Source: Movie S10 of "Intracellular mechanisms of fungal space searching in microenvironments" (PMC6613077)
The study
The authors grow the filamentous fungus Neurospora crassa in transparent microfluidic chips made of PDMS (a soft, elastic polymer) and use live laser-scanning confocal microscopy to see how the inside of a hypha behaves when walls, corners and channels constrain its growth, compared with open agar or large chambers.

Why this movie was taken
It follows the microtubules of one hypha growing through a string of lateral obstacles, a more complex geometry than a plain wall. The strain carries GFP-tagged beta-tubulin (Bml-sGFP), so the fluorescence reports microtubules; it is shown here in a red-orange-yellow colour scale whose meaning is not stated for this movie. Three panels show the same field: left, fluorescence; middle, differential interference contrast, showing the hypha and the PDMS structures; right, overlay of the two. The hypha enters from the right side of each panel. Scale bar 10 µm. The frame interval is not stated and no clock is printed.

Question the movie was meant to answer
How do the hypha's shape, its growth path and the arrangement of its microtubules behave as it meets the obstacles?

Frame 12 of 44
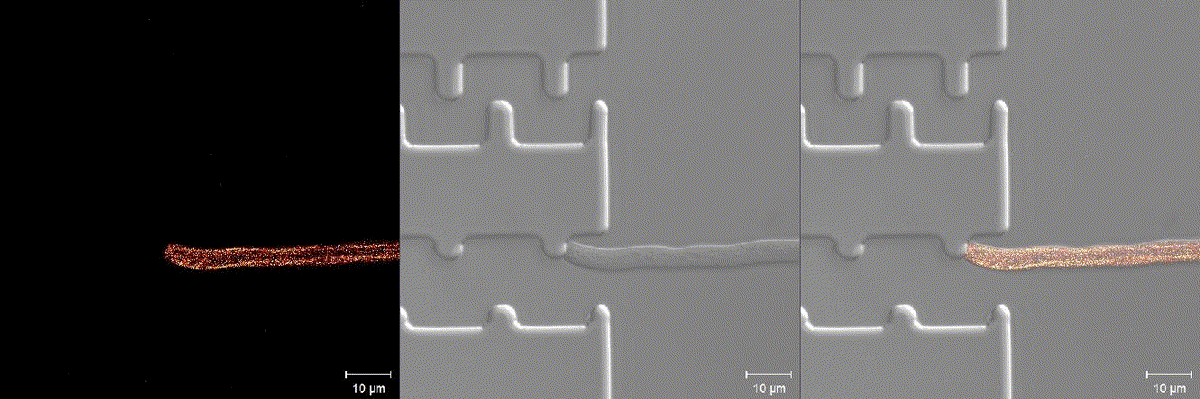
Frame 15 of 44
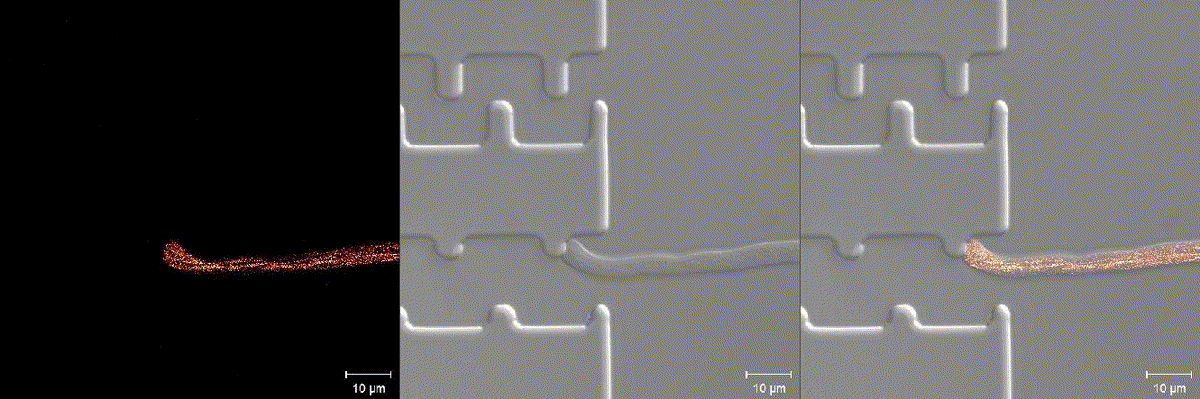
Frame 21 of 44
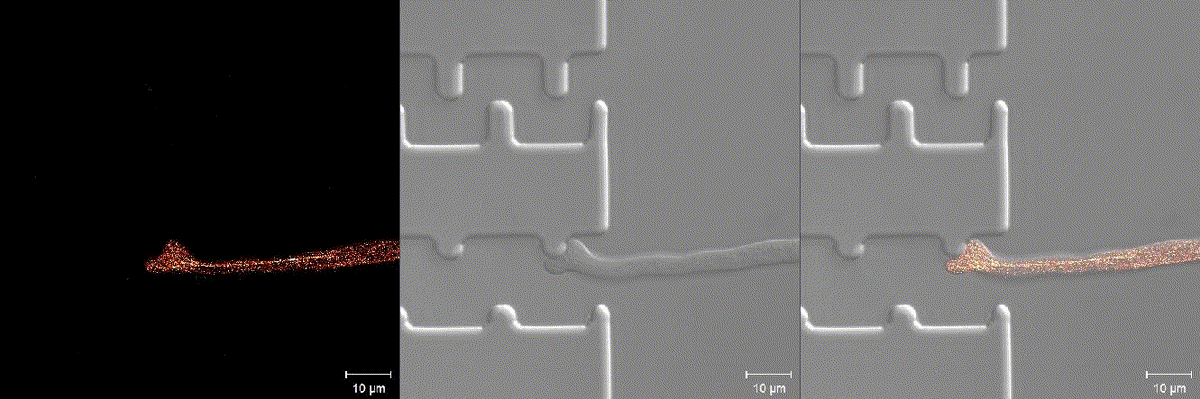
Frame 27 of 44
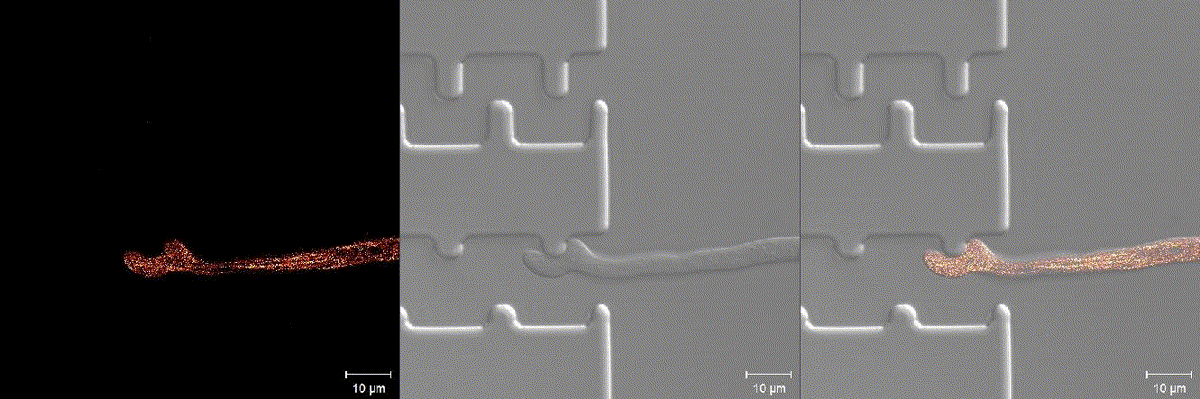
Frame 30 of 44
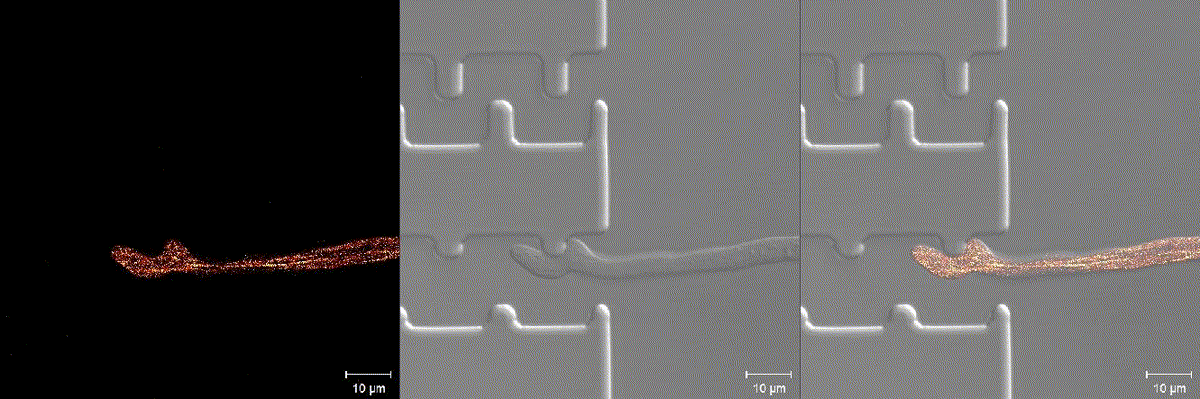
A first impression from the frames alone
Growth restarts from a flank site and the original tip is abandoned, leaving one active apex. Seen: extension at the nose almost stops. A narrower bump, about 3 µm wide, forms on the free shoulder at frames 16-18, passes under the knob and widens to about 4.5 µm, while the nose stays wedged and does not grow. The delay from contact to a visible bump is about seven frames. This is neither a smooth turn of the old tip nor a fork with two growing branches. Inference: the growth machinery may have moved to the flank, or a second centre may have formed and the first shut down. The initial narrowness fits a small vesicle supply that builds up.

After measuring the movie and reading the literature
A blocked fungal tip regrows from its side
In the one collision filmed, a fungal filament jammed head-on into a small knob swells along the obstacle and restarts as a single narrow bud from the free edge of its tip, which the authors already describe as obstacle-induced branching with the second branch blocked.

What cannot be settled comes first: this movie labels only tubulin, so it cannot show whether the growth centre dissolved and reformed or slid along the dome. My test for microtubule recession failed its control in S8 and is set aside.

What is seen is one collision in one hypha. The tip meets the first knob at frame 10. Advance falls from about 1 µm per frame to 1.1 µm over six frames. The apex still gains area at about a third of its free rate, spreading along the knob face while the trunk shifts sideways by about 3 µm. At frames 17-18 the lower end of that face clears the knob as a bud, an onset that holds across nine threshold settings. In transmitted light it is 2-2.7 µm tall at frames 18-19 and about 4 µm by frames 24-25, with a notch marking it off from the trunk. It grows about 0.8 µm per frame and reaches the second knob. The nose stays wedged. Its area rises about 12% as the bud emerges and is then flat to the end, so it does not extend steadily but is not perfectly inert. The observation is confirmed, with the restart placed at the edge of the contact face rather than on a separate flank.

Of five other movies, one repeats the single bud (S11, a corner) and one shows the two-bud version (S8, a flat wall). S7 turns smoothly and S9 shows no bud in the sampled frames. S13 is mixed: its jammed corner sprouts later. 'Abandoned' therefore holds only for the period filmed.

The best-supported reading, about 85%, is collision-induced splitting with one arm blocked. The authors say so, citing Movie S10 as a near-orthogonal collision with a short obstacle that blocked a second branch, and Fig. S24 shows the leftover pockets. In their wall collisions the Spitzenkörper fades and daughters appear at about two minutes (Figs S21-S22; Figs S19-S20 show the bulging and microtubule sequence). If Fig. S24's 11.6 s interval applies here, the delay is 80-95 s; that is inference.

A sliding centre remains possible at about 10%. In Candida, new growth can begin while the Spitzenkörper still oscillates. The vesicle-supply explanation for the narrow start is untested. What is left as new is only the measurement of this single event; the finding itself is in the source paper.

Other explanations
1. Continuous relocation: one growth centre slides along the dome to the free edge. For: contours spread gradually in frames 11-17. Against: the bud is narrower than the trunk with a notch, and Figs S21 and S22 show separate daughter Spitzenkörper in wall collisions. Needs a marker; about 12%. 2. Mechanical extrusion only. Against: the bud holds about 0.8 µm per frame and forms a tube that reaches the next knob. Under 3% as the whole account. 3. Focus, threshold or display artefact. Against: DIC and tubulin outlines agree, and the bud onset holds at nine settings. Under 1%. 4. Nose keeps growing out of plane. DIC shows no sideways extension to frame 44; growth purely in z is not excluded, and the 12% area gain is unexplained. About 2-3%. 5. Small vesicle supply as the reason for the narrow start: untested; a small free edge beneath the knob explains it equally well. Rivals 1 and 5 concern mechanism and could coexist with the class named as best.

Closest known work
Nearest: PMC6613077 (source, opened): same movie and same reading, a near-orthogonal collision with the second branch blocked. Left as new: only the measurements of this one event. PMC4371639 (passages read, Candida albicans): perpendicular contact delays reorientation and new growth emerges along the barrier while the Spitzenkörper still oscillates; same delayed restart, but the Spitzenkörper persists and there is no tip splitting. PMC12109565 (passages read): N. crassa shows apical splitting and collision-induced branching at corners and blunt obstacles; same class, no one-sided bud measured in the passages read. PMC8092280 (passages read): N. crassa in 1 µm channels loses the CHS-1 signal on arrest and can regrow from several axes; different geometry. PMC10964749 (passages read): trapped arbuscular mycorrhizal hyphae retract cytoplasm and branch elsewhere; different response. PMC8163874 and PMC7481688 seen in searches only, not opened.

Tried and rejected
Microtubule recession: front-to-trunk brightness showed no drop after contact in S10, but also none in S8 (ratio about 0.8 before and about 1.0 after contact), where the paper's account predicts it; the measure fails its positive control and is not counted (first attempt). Threshold dependence was tested at nine settings: bud onset and the stall hold, and the small nose gain also holds and is reported. Drift and focus do not explain the bud. Automatic lower-edge widths after about frame 28 are invalid because the tip rises above the crop, and were not used. No exact one-sided escape from another group was found in the passages read.

